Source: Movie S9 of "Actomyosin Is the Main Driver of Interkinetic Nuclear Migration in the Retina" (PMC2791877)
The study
The authors film nuclei in the retinal neuroepithelium of living zebrafish embryos. In this tissue, nuclei of dividing progenitor cells change position between the apical and basal sides during the cell cycle. The authors test which parts of the cytoskeleton are involved.

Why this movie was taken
Centrin2 is a centrosomal protein at the interface between microtubules and the centrosome. Here it is knocked down with a translation-blocking morpholino in only some cells, so morphant and non-morphant cells can be compared in the same epithelium. Morphant nuclei carry H2B-RFP (red); nuclei without morpholino carry H2B-YFP (apparently shown green). The paper does not explain nuclei of mixed colour. Live confocal imaging, single panel, starting at 32 hpf, one frame every 2 min. The printed clock runs from 0 to 500 min, although the caption says 6 h. No scale bar is visible and the apical and basal sides are not labelled.

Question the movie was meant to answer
How do nuclei with and without the centrin2 morpholino move over time within the same epithelium, and do they differ?

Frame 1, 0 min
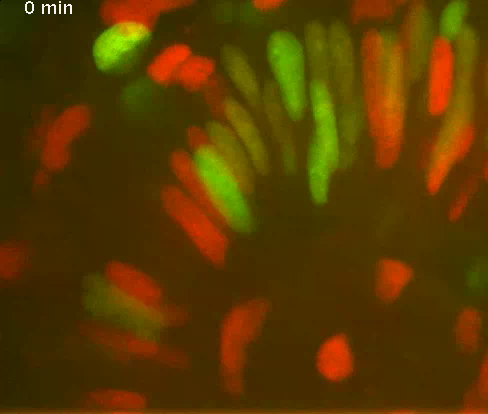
The retinal neuroepithelium is a single layer of tall, thin progenitors, each spanning from the apical to the basal surface, with nuclei packed at different depths. From other work, nuclei wander during much of the cycle, then move rapidly to the apical surface in G2, where the cell rounds up and divides. Actomyosin and microtubule motors have both been proposed to drive this. Centrin2 knockdown probes the link between microtubules and the centrosome, which in these cells usually sits at the apical end. If that link pulls nuclei apically, morphant H2B-RFP nuclei should lag or stall while H2B-YFP neighbours in the same tissue move normally.

At the start, both populations occupy the same epithelium: elongated nuclei stand side by side in a fan, aligned with the long axes of their slender cells and staggered in depth. That shape fits interphase nuclei squeezed by neighbours. The fan's curvature suggests an optic cup with its apical surface on the outer, convex side and basal toward the concave centre, though this is unlabelled. Two compact, bright H2B-RFP nuclei lie together near the outer rim, possibly sisters from a recent division. The scattered nuclei within the concavity may belong to lens or other tissue. A single frame cannot show whether morphant nuclei move differently.

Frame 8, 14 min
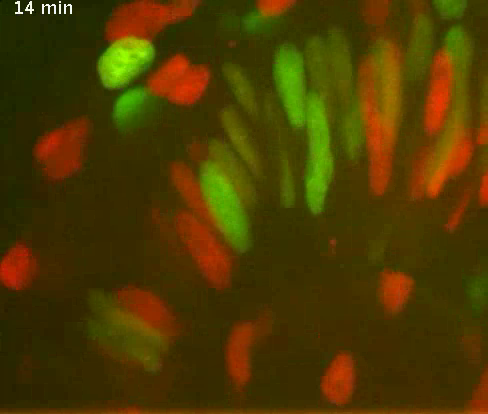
The progenitors spend this interval mostly in interphase: nuclei with and without the centrin2 morpholino stay elongated and keep nearly the same depths, and none makes a directed run to the apical rim or enters mitosis. Most displacement is shared by neighbours of both labels, so it reflects tissue drift or growth. One long H2B-RFP nucleus does shift basally relative to the dim mixed-label nucleus beside it and a nearby H2B-YFP nucleus. Such small moves fit interphase wandering, perhaps driven by crowding or actomyosin, though a change of focal plane could contribute.

The paired H2B-RFP nuclei stay compact and touching, without separating or elongating, which leaves the earlier suggestion of recent sisters unsupported. The H2B-YFP nucleus brightening near them is probably coming into focus. A morphant defect cannot be judged yet: fast apical migration is known to be brief, and neither population has attempted it here.

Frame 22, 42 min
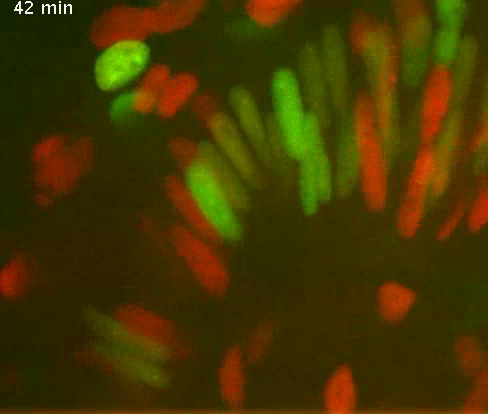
Both populations are still in slow interphase movement, and several nuclei slip basally whether or not they carry the morpholino. An H2B-YFP nucleus slides toward the concave centre, coming to lie alongside the next H2B-YFP nucleus. One dim mixed-label neighbour slides basally at least as far, while others nearby move much less, so nuclei in adjacent columns move independently of label. The long H2B-RFP nucleus shortens mainly because its apical end retreats while its basal tip advances less. These gradual, unequal shifts look more like nuclei squeezing through crowded neighbours than a motor run, and actomyosin contraction could contribute. Knockdown has thus not frozen morphant nuclei, but no nucleus makes a fast apical run, so the centrosome link remains untested.

Two H2B-RFP nuclei now sit end to end along one column. The basal one was already faintly present, so it probably came into focus; no mitosis produced it.

Near the rim, the paired H2B-RFP nuclei become more distinct, while another H2B-RFP nucleus outside the fan becomes lobed with a small separate body, perhaps early apoptosis or overlapping nuclei.

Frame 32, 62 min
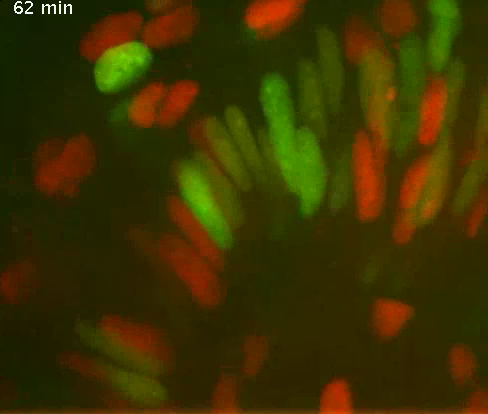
The progenitors are still mostly moving nuclei slowly and basally, in both populations. A dim H2B-YFP profile lengthens basally between its neighbours, which could be one stretching nucleus or a second nucleus emerging beneath it. A mixed-label nucleus slides basally until it lies across the deeper of the two end-to-end H2B-RFP nuclei. The long H2B-RFP nucleus keeps shortening and broadening as its apical end withdraws, and the deeper bright H2B-YFP nucleus does much the same. This shared behaviour suggests passive squeezing or actomyosin reshaping that does not require centrin2, although nuclear tilt could contribute.

At the outer edge of the fan, an H2B-RFP nucleus now looks rounder. It could be nearing mitosis, but shows no condensed chromosomes, and no fast apical run was seen.

The paired H2B-RFP nuclei come apart without dividing. The small body beside the lobed nucleus is gone, which weakens the apoptosis reading. An H2B-RFP speck beside the mixed-label nuclei moves toward the rim by 50 min and is deeper again by 62 min; it may be chromatin debris.

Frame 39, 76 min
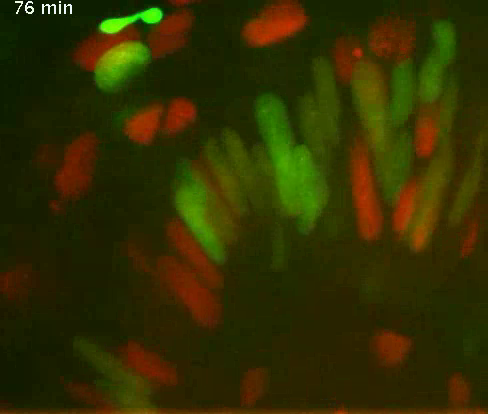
The retina is still in slow interphase movement, with morphant and non-morphant nuclei shifting basally together by similar amounts. Cells outside the fan at one side barely move, while those in its concavity shift even further, so most of this is tissue drift or growth. The dim H2B-YFP profile now resolves into two nuclei, one slipping deeper beneath the other.

At the outer edge, the rounder H2B-RFP nucleus enlarges and turns grainy. This may be early chromatin condensation, so a morphant cell might be approaching mitosis at the presumed apical side; its journey there was not seen. The H2B-RFP speck is now nearer the rim, against the drift, as chromatin debris carried apically might be, though it could be a second fragment.

Outside the fan, an intensely bright H2B-YFP nucleus enters within minutes and stretches into two lobes joined by a thin bridge. It is probably a migrating cell, perhaps a leukocyte, squeezing through tissue; a dividing cell with bridged chromatin is less likely.

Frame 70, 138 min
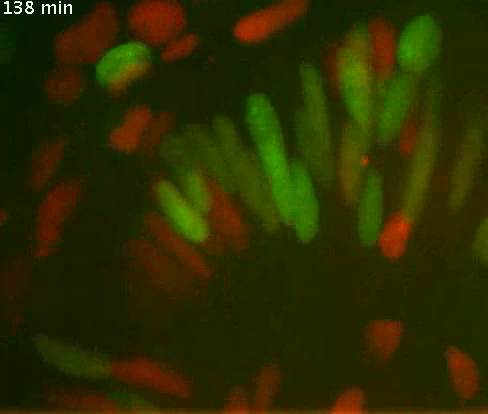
One cell with the morpholino and one without now divide. Just beyond the convex rim, an H2B-RFP nucleus turns clumpy by 90 min and forms a narrow plate at 96–98 min. It looks broad at 100–104 min and narrow again at 106–108 min, as a turning plate would, then two separate chromatin sets appear at 110 min. Knockdown therefore does not block segregation there, but this cell probably belongs to overlying tissue.

In the fan, H2B-YFP chromatin turns grainy near the rim by 102 min, partly overlapping a long H2B-YFP nucleus. It forms a plate at 114 min and two sets side by side along the rim at 116 min. One set stays visible as a compact mass at 118 min, smooths by 128 min and is elongated and slightly deeper by 138 min, probably squeezed back among its neighbours. Division at the rim supports calling it apical.

Two H2B-YFP nuclei near the rim come to overlap in one broad profile. An H2B-YFP and a deep H2B-RFP nucleus shift basally, so knockdown still permits basal movement.

The grainy H2B-RFP nucleus flattens into a short bar near 90 min, then becomes smooth and narrow. Its total signal is not clearly halved, so division is unproven. The H2B-RFP speck moves back and forth, ending deeper. The bilobed cell rounds into one compact ball and fades by about 120 min, so it may be a leukocyte or a dying cell.

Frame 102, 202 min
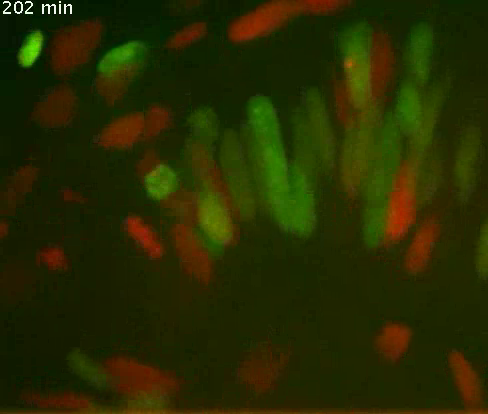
A progenitor carrying the centrin2 morpholino now moves its nucleus apically and then enters mitosis. At the fan's edge, the dim, broad H2B-RFP nucleus advances toward the rim by about half its length between 142 and 182 min. Both its ends move, while its slender H2B-RFP neighbour slides basally, so shared tissue drift is not the cause. It holds that depth, condenses by 194–196 min and forms a narrow plate by 202 min. Premitotic apical movement thus probably survives knockdown here, although overlap makes its early outline uncertain.

Beside it, a bright H2B-YFP nucleus shifts apically by about a quarter of its length at 158–172 min, then returns as it shortens and rounds by 184 min. Its chromatin is condensed by 188 min and forms a plate at 196–198 min, about half an interphase nuclear length nearer the rim. The round ball of 202 min, closer still, is probably one separated set seen face-on. This cell thus covers its final stretch while already mitotic, when rounding could help pull chromatin apically.

Nearer the rim, two dim mixed-label nuclei turn grainy by 180 min and probably divide, one by about 184 min. The broad H2B-YFP profile separates into two nuclei, the deeper slipping basally. The speck moves apically, back, then quickly apically, so transport in both directions is possible.

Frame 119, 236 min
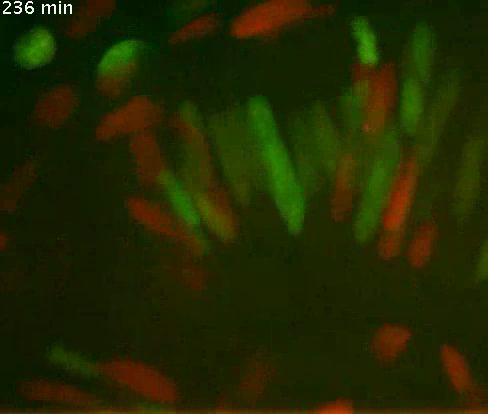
The progenitor carrying the centrin2 morpholino that approached the fan's edge now separates its chromosomes, so knockdown does not prevent segregation there. Its narrow H2B-RFP plate persists until 208 min, and by 210 min there are two chromatin sets. The deeper set fades within about 4 min, probably leaving focus. The more apical one stays compact until about 216 min, then stretches basally by 222 min, as a decondensing daughter regaining a slender shape would. From condensing chromatin to separated sets takes about 14 min, so mitosis is not obviously slowed.

The H2B-YFP ball beside it smooths by 206 min, then slides basally and thins, as a newly formed daughter would. Daughters with and without the morpholino thus re-enter the crowd of slender nuclei in the same way.

On the other side of the fan, a non-morphant nucleus withdraws its basal end toward the convex rim by about 218 min while its apical end stays in place. It condenses, and by 232–236 min forms a narrow H2B-YFP plate along the apicobasal axis. That orientation would place daughters side by side.

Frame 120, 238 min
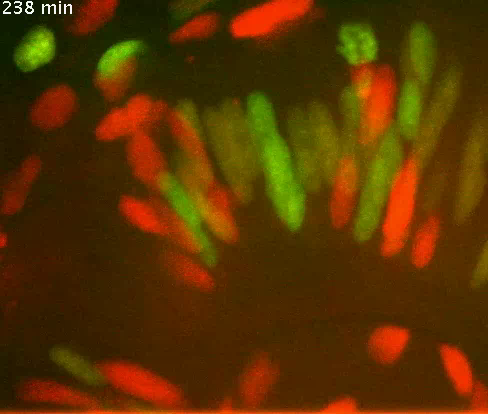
A progenitor without the morpholino is still in mitosis at the presumed apical rim, and its chromosomes are being rearranged. The narrow H2B-YFP plate of 236 min is now a broad, lumpy mass with a darker centre. Within 2 min, this is best explained by the spindle turning so that the plate is seen nearly face-on, or by a plate that was not yet fully aligned. A small change of focus could add to it. Two separated chromatin sets are not visible, so anaphase has not been shown. My inference that the daughters would lie side by side was therefore premature, since the spindle may still be rotating.

The other nuclei, morphant and non-morphant, keep nearly the same depths, and none makes an apical run. H2B-RFP nuclei brighten everywhere together with the background, which points to a change in imaging settings rather than to histone expression or chromatin condensation. The comparison of migration is thus unchanged.

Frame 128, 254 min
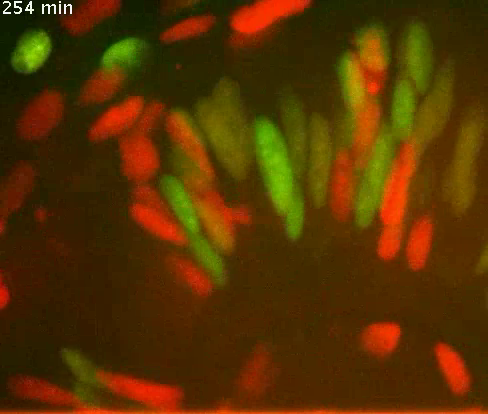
A progenitor without the morpholino completes chromosome segregation at the presumed apical rim. The lumpy H2B-YFP mass splits into two condensed plates by 240 min, and the plates lie side by side along the rim, so the inference I called premature holds: this division is roughly in the plane of the epithelium. One plate tilts by 244 min. Both sets swell and dim by 246–248 min, as decondensing chromatin would, and by 252 min one daughter is elongated and slightly deeper, probably squeezed by its neighbours. The other is overlapped by a mixed-signal nucleus.

As the plates part, the H2B-RFP nucleus just beneath sends a thin tip toward the gap between them. Crowding probably deforms it; the tip's bright speck then drops basally, so it may be chromatin debris. This is not a clear morphant apical run.

The long H2B-YFP nucleus resolves into two overlapping nuclei, the larger slipping basally. Part of its earlier apparent length was therefore overlap. The migration comparison stays undecided.

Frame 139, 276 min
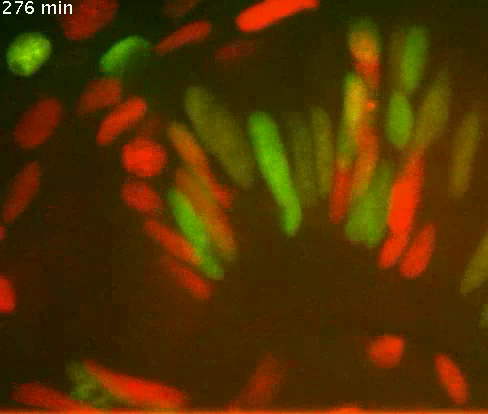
A second progenitor at the fan's outer edge carrying the centrin2 morpholino enters mitosis. Its H2B-RFP nucleus is still smooth and rounded at 258 min, is clumped by 260–262 min and forms a narrow bar at 264–266 min. It then appears as a round, grainy disc at 268–274 min and a compact, almost evenly bright mass by 276 min. This fits chromosomes gathering into a plate that is seen first edge-on and then nearly face-on, as a turning spindle would show it. No separated sets are visible, so anaphase has not been shown. Microtubule-based chromosome alignment therefore probably persists, though residual centrin2 could contribute. The nucleus was already at the edge before condensing, so its apical approach remains untested.

Elsewhere movement is slow. A deep H2B-YFP nucleus slips basally and its outline becomes broad and notched, probably two overlapping nuclei. The broad mixed-label profile briefly shows two apical tips, then only one elongated nucleus, so it was probably also an overlap rather than one large nucleus.

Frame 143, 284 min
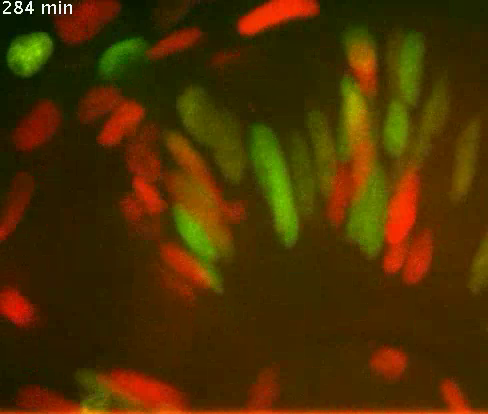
The second mitotic progenitor carrying the centrin2 morpholino probably segregates its chromosomes, but its parts cannot all be followed. The compact H2B-RFP mass of 276 min gives way by 278 min to a dim, smooth nucleus in the same place, while lumpy bright chromatin lies about a nuclear diameter deeper along the edge. At 280–282 min this is a sharp, narrow bar holding about half the signal of the earlier mass. That fits one separated set, with its sister out of focus and the dim nucleus a neighbour uncovered behind it. A metaphase plate turned edge-on, or a second cell's plate, could look similar.

By 284 min the bar tilts, broadens and dims. Beside it a smaller, grainy H2B-RFP body appears where another nucleus already lay, so a neighbouring morphant may be condensing.

Elsewhere, morphant and non-morphant nuclei mostly share a small basal drift, and neither makes a clear apical run, leaving the migration comparison unchanged.

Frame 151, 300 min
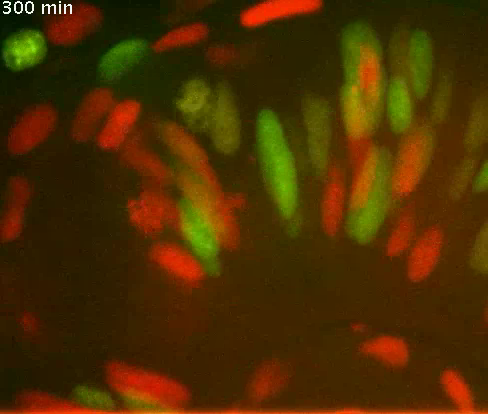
A morphant nucleus now makes a plausible apical move. A bright, deep H2B-RFP nucleus on the far side of the fan keeps its depth until about 286 min, then shifts apically by over half a nuclear length by 300 min. The broad H2B-YFP nucleus beside it moves less and a deeper H2B-RFP nucleus hardly at all, so tissue drift is not the whole cause. Apical movement may therefore survive centrin2 knockdown, but it increasingly overlaps a mixed-label nucleus and no condensation follows yet, so a G2 run is unproven.

At the fan's edge, a neighbouring morphant probably follows the second one into mitosis. The grainy body grows into a round, clumped H2B-RFP mass by 286–290 min, narrows to a long plate at 296 min and looks ragged and broad again at 300 min. A smooth H2B-RFP shoulder beside it at 286–294 min could be a decondensing product of the earlier division. One cell with a repeatedly turning plate remains possible, since the overlapping nuclei cannot be followed separately.

Near the rim, the broad mixed-label profile separates into two nuclei. The more apical rounds up and is grainy by 300 min, probably entering prophase.

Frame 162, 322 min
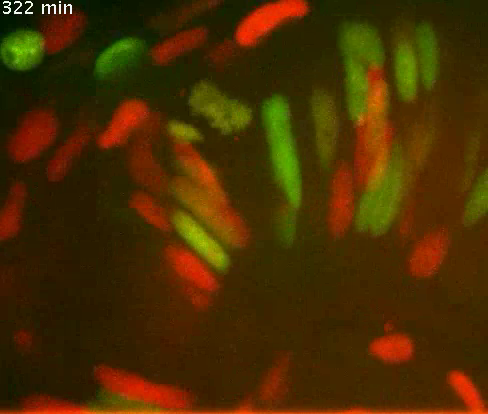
Mixed-label progenitors now divide near the presumed apical rim, with two neighbours entering mitosis minutes apart. The grainy nucleus I called prophase forms a narrow plate by 308 min and still holds it at 316 min. By 318 min it has two separate chromatin sets, one slightly deeper and one nearer the rim, so segregation takes about 18 min from the grainy stage. The more apical set then merges in view with the slender neighbour, which turns grainy by 312 min and is part of a broad, lumpy mass by 322 min, fitting prometaphase.

At the fan's edge, the morphant plate is replaced by a smaller, compact H2B-RFP mass at 302–304 min, which is smooth and elongated by 312 min. This fits one daughter after anaphase, with its sister out of focus, so spindle failure or cell death is unlikely.

A small H2B-YFP nucleus shifts apically by about half its length without condensing. The morphant that moved apically on the far side fades, probably leaving focus, so its suspected G2 run stays unconfirmed.

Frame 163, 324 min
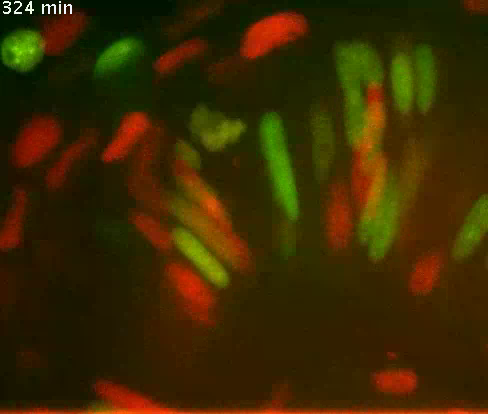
Between these two frames the tissue moves as a whole rather than nuclei migrating individually. Morphant, non-morphant and mixed-label nuclei in the fan shift basally together, cells in the concavity shift about twice as far, and the outermost cells on one side hardly move. A graded jump within 2 min is too fast and too widely shared for interkinetic migration. The embryo probably shifted or tilted, and the changed nuclear profiles suggest a slightly different focal plane.

The broad mixed-label mass now shows a brighter, narrower bar with a dimmer, smoother lobe at an angle to it. The bar is probably the second cell's chromosomes gathering into a plate, while the lobe is probably the more apical daughter of the first cell, already decondensing. The small body on the deeper side also dims and smooths and turns toward the apicobasal axis, as its sister would. Separated sets are not evident within the bar.

The migration comparison is unchanged.

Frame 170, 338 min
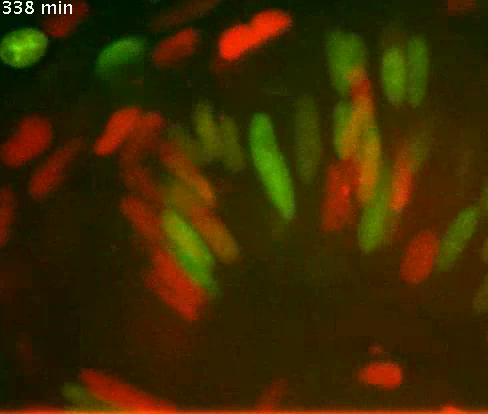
The second mixed-label progenitor completes chromosome segregation near the presumed apical rim. By 326 min its chromatin forms two roughly parallel plates still joined by a bridge, and by 328 min the sets are well apart along the rim, so the division lies roughly in the plane of the epithelium. The smooth lobe beside one set persists, which supports it being the first cell's daughter. By 332–334 min the sets lie close together again, then dim, smooth and lengthen apicobasally by 338 min. That fits decondensing daughters squeezed back into slender cells by spindle disassembly and crowding. Because mixed label leaves centrin2 status unknown, these divisions do not test the knockdown.

Two deep H2B-RFP nuclei on the far side shift slightly apically, somewhat more than the shared drift, but neither condenses or makes a fast run. Morphant migration is slow here, so this interval adds no test of the G2 run.

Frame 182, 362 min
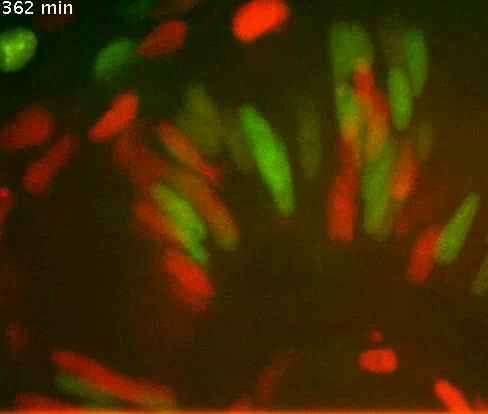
The progenitors are back in slow interphase wandering, with no visible mitosis or fast apical run in either population. Nuclei in the same columns pass one another. Near the rim, one of two side-by-side H2B-YFP nuclei slides basally by about half a nuclear length after 350 min while its neighbour stays apical. Deeper, a morphant H2B-RFP nucleus narrows and pushes its basal tip deeper until about 350 min, as the H2B-YFP nucleus beside it shifts apically, beyond the small apical tissue drift. Such counter-movement fits crowding, where one nucleus yields space as another advances, perhaps helped by actomyosin.

On the far side, an H2B-YFP profile also shifts apically, more than the deep H2B-RFP nucleus beneath it, but it becomes notched, so overlapping nuclei contribute. One probable mixed-label daughter lengthens basally, then fades, likely leaving focus.

Non-morphant nuclei move both ways and a morphant can still move basally. Without a G2 run to compare, the knockdown's effect on apical migration remains undecided.

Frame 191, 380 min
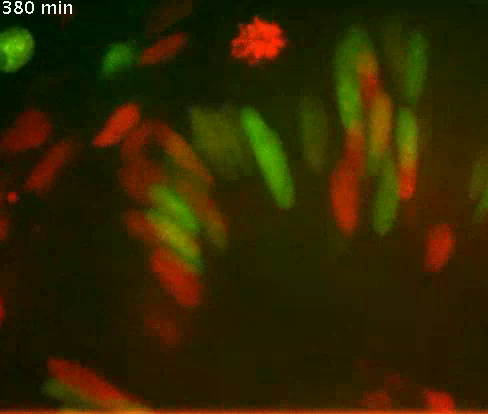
A cell carrying the centrin2 morpholino enters mitosis just beyond the convex rim. Its bright H2B-RFP nucleus is smooth until about 364 min, turns ragged by 368–374 min, opens around a darker centre by 376 min and forms a round rosette with projecting chromosome arms by 380 min. That sequence fits prophase into prometaphase, with chromosomes probably arranged around the spindle and seen near the pole. A monopolar spindle after centrosome disturbance could look similar, so only later segregation can tell. The nucleus was already outside the fan and may belong to overlying tissue, so it does not test apical migration.

In the fan, an H2B-YFP nucleus slides basally by over half its length, mostly after 374 min, overlapping the H2B-RFP nucleus below, which moves much less. Crowding or cytoskeletal pushing could drive it. Deep nuclei on both flanks spread outward after 376 min while several in the concavity vanish, so a tissue or focal shift contributes. The migration comparison remains undecided.

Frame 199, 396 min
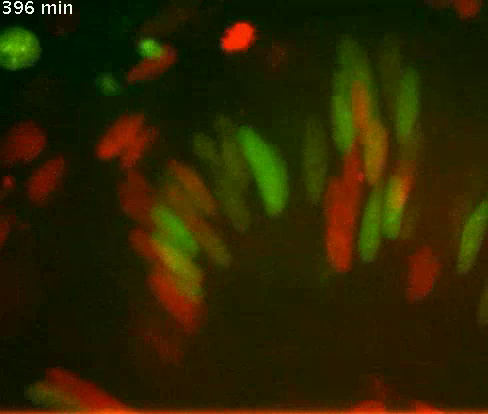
The morphant cell beyond the convex rim completes chromosome segregation, so centrin2 knockdown does not prevent a working bipolar spindle here, which argues against the monopolar reading. Its H2B-RFP rosette keeps rearranging until 390 min, then becomes two adjoining masses by 394 min. By 396 min these have separated into a bright compact set and a faint one, probably leaving focus because the spindle is tilted. A nearby H2B-YFP body splits into two within the last 2 min, probably also anaphase, although no clear plate preceded it.

In the fan, a basal drift carries both populations, but an H2B-YFP nucleus moves about twice as far, passing the H2B-RFP nucleus that lay beneath it. That morphant nucleus holds its depth, perhaps displaced apically by crowding as its neighbour advances. The broad mixed-label profile resolves into slender nuclei, one extending basally beyond the drift. No morphant makes a fast apical run, so the migration comparison remains undecided.

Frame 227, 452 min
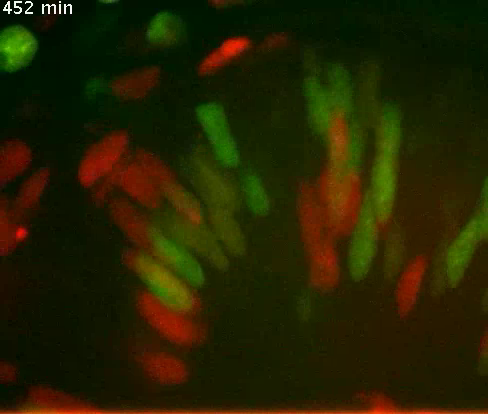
Two progenitors without the morpholino shift their nuclei apically, about half a nuclear length or more, against a slight basal drift. The bright H2B-YFP profile lengthens from 406 min and resolves by 434 min into two nuclei, the shallower pulling away apically while the deeper stays behind; no condensed chromatin appears, so this is uncovered overlap rather than division. After 444 min the shallower one also withdraws its basal end, opening a gap, which could be the start of a G2 approach or crowding. On the far side, a deep H2B-YFP nucleus moves apically, mostly around 424–434 min, exposing an overlapping H2B-RFP nucleus that does not follow. One lagging morphant does not establish a defect.

At the fan's edge, a morphant nucleus behaves much like the near H2B-YFP one: after about 444 min its basal end withdraws and it becomes short and broad. The large H2B-RFP mass elsewhere separates into overlapping nuclei, making individual movement uncertain there.

Beyond the rim, both probable morphant daughters lie flattened along the surface, supporting segregation and membership of overlying tissue. One H2B-YFP body there swells and dims, as a decondensing daughter would. The H2B-RFP speck drops basally, then jumps apically by 424 min, consistent with transport in both directions.

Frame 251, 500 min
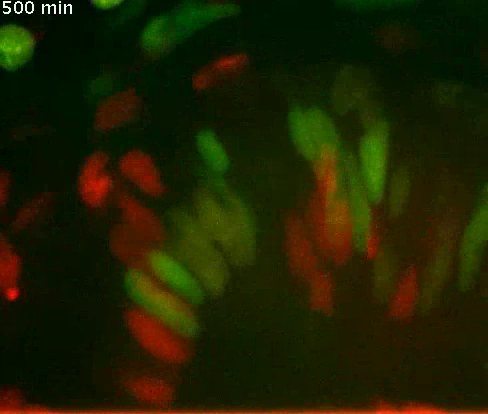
Three divisions, or probable divisions, overlap near the presumed apical side, in cells with and without the centrin2 morpholino. The H2B-YFP nucleus that had pulled apically shortens and rounds by 456 min, turns grainy by 460–462 min and forms a ragged plate by 468 min. Separate, unequal chromatin bodies by 476 min, then a smooth, slender nucleus by 500 min, suggest division with one daughter leaving focus. Its earlier shift was therefore probably premitotic migration.

At the fan's edge, the morphant nucleus that had broadened shrinks to a short oval by 456–460 min. It is grainy by 462 min, a round clumped mass until about 474 min and two parallel H2B-RFP plates at 476 min, which then swell and smooth. Both cells thus take about 14–16 min from grainy chromatin to separated sets, so chromosome segregation survives knockdown without obvious delay. The morphant's approach was a withdrawal of its basal end over a short distance, and no long run was seen.

A mixed-label nucleus near the rim turns grainy by 488 min, forms a compact bar at 492–498 min and is broad again by 500 min.

The movie ends with basal movement, short apical approaches, mitosis and segregation evident in morphants, arguing against arrest. A modest change in speed cannot be excluded.

